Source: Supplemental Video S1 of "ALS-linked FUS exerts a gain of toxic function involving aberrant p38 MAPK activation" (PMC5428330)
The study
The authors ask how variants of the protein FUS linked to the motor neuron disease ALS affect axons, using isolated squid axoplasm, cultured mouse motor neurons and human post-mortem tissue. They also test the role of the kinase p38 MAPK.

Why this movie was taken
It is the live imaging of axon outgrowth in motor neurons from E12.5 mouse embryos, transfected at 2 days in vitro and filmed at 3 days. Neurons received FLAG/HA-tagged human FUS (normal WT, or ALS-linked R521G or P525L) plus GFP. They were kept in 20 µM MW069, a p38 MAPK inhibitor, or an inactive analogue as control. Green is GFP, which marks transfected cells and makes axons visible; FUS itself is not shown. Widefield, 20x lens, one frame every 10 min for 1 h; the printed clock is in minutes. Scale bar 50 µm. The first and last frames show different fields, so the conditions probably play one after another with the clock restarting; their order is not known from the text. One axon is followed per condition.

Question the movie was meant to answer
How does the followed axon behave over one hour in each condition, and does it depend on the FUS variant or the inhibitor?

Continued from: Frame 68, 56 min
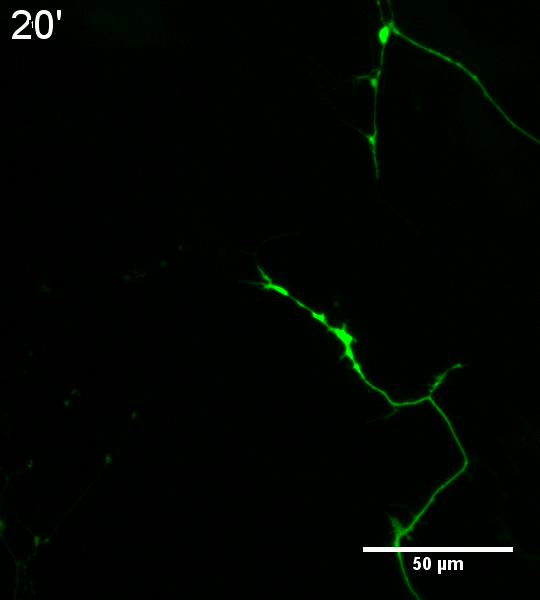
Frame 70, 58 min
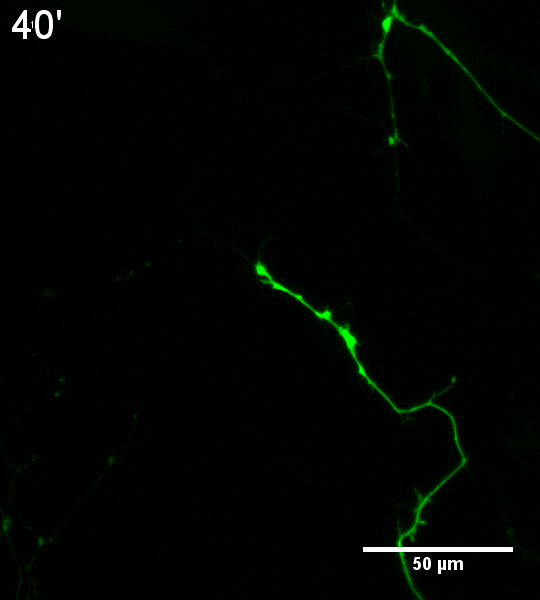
The followed axon has nearly stalled, reorganising its growth cone instead of gaining ground. The GFP-rich prong fills into a compact cone and noses forward by 30 min, but by 40 min it is back near its 20-min limit. The competing prong is drawn in and the faint side thread shortens, so exploration has narrowed without sustained advance.

The growing side branch reverses too, shortening and ending in a small bulb, while the adjoining shaft bows without clearly lengthening; the branch has probably stopped pulling. Saved branch material is thus not yet becoming tip advance. The GFP-rich body behind the cone does not move forward, weakening the packet idea. Farther back, the spiky fan shifts roughly 8–12 µm tipward, mostly by 30 min, which fits a slow growth-cone-like wave, though local branching could look similar.

A neighbouring neurite's GFP-rich end thins while its faint extension reaches about 20 µm farther. Under the same variant and drug, one tip therefore stalls while another grows about 1 µm per minute. MW069 has not clearly sped the followed axon with R521G FUS, but its stall cannot stand for the whole condition.

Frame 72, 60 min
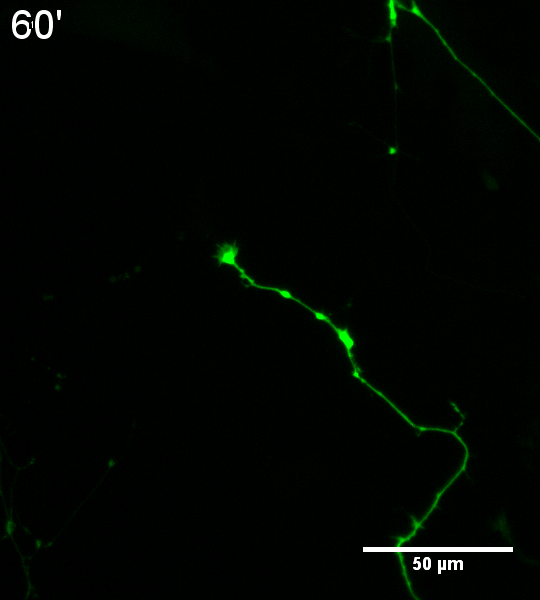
The followed axon escapes its stall, and its tip gains about 11 µm between 40 and 60 min. Its growth cone noses forward as a narrow wedge at 50 min, then spreads into a rounded fan fringed with finger-like projections, probably filopodia. The faint side thread disappears and the losing prong remains as a small spur, so one path has won. The largest swelling stays almost in place while the shaft ahead lengthens and thins, which fits distal growth, perhaps partly stretching. Farther back, the side branch becomes beaded and its base slides toward the axon's origin. The spiky fan shrinks without moving on tipward, weakening the wave idea.

A neighbour's faint extension lengthens by roughly 17 µm as its thicker end narrows, bringing its tip about 50 µm from its position at 0 min.

The followed axon's net advance is about 20 µm, like the R521G axon without inhibition. p38 inhibition thus accompanies vigorous growth with P525L but no clear gain in the followed axon with R521G, although the neighbour, probably under the same condition, advanced as far as the baseline axon with normal FUS. Variant differences remain unproven: single axons vary, and branching, steering or supply could have limited this one.

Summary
Motor neurons extend axons when the growth cone's actin-driven protrusions are held by adhesion and filled with microtubules, using material carried from the soma. The movie plays six one-hour clips, one followed axon each, and a card before every clip, including the first, names its condition; times here are movie labels.

With normal FUS and the inactive analogue (0–5 min), the tip advances about 50 µm. With normal FUS and MW069 (11–16 min), the cone splits repeatedly, one lobe wins, and the tip gains about 70 µm, from about 80 µm of new shaft. With P525L FUS and analogue (22–27 min), the cone protrudes and steers but loses each gain, so net growth is near zero. With P525L and MW069 (33–38 min), the axon adds about 110 µm of shaft, but turns across a cell, so its tip ends about 75 µm from its start. With R521G and analogue (44–49 min), it gains about 20 µm along a zigzag path of 30 µm. With R521G and MW069 (55–60 min), it also gains about 20 µm, stalling midway while side branches remodel. No followed shaft breaks.

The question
The movie answers partly. It clearly shows how each followed axon behaves: steady growth at 0–5 and 11–16 min, a stall at 22–27, the most added shaft at 33–38, and slow, uneven growth at 44–49 and 55–60. Less growth with either mutant than with normal FUS, all with the analogue, fits impaired outgrowth, and the P525L pair fits a p38-dependent limit. The followed R521G pair shows no clear benefit from the inhibitor.

Dependence on variant or drug remains unproven. Each condition has one followed axon, different neurons are compared, and neighbours vary: at 55–60 min a neighbour's thin extension advances about 50 µm while the followed axon gains 20. FUS, p38 activity and transport are not visible. Other work points both ways: stem-cell-derived P525L motor neurons branch and regrow more [PMC8410767], while P525L simplifies axons in frog embryos [PMC7616130].

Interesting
1. The stalled P525L axon keeps protruding and turning (22–27 min). Its failure is probably in consolidation rather than in protrusion: I am confident of the behaviour, unsure of the cause. GFP shows shape, not actin, and mutant FUS lowers growth-cone actin density in frog neurons [PMC7616130]. Imaging actin, EB3-labelled microtubule ends and kinesin cargo in many cones would separate weak actin or adhesion, microtubule entry and supply.

2. Shaft addition and tip advance differ. The untreated R521G axon adds roughly 30 µm of shaft for 20 µm of advance (44–49 min), and the P525L axon with MW069 slides its branch point about 13 µm backward while growing (33–38 min). Scored by tip position, that axon barely exceeds normal FUS with MW069 (75 against 70 µm); scored by added shaft, it leads clearly (110 against 80 µm). Weak or uneven adhesion is plausible; confidence is moderate. Bleached shaft marks, traction measurements and varied laminin would test it.

3. A GFP-rich body tethered to the R521G axon stretches, then moves to the edge of a faint cell behind a small leading bead, and its tail breaks up (44–49 min). That cell may pull or engulf axonal material; confidence is low, since tether recoil or drift is possible. In the P525L axon with MW069, a body on a thread seems instead to move back toward the shaft (33–38 min). Glial and membrane markers, with a phagocytosis blocker, would test it.

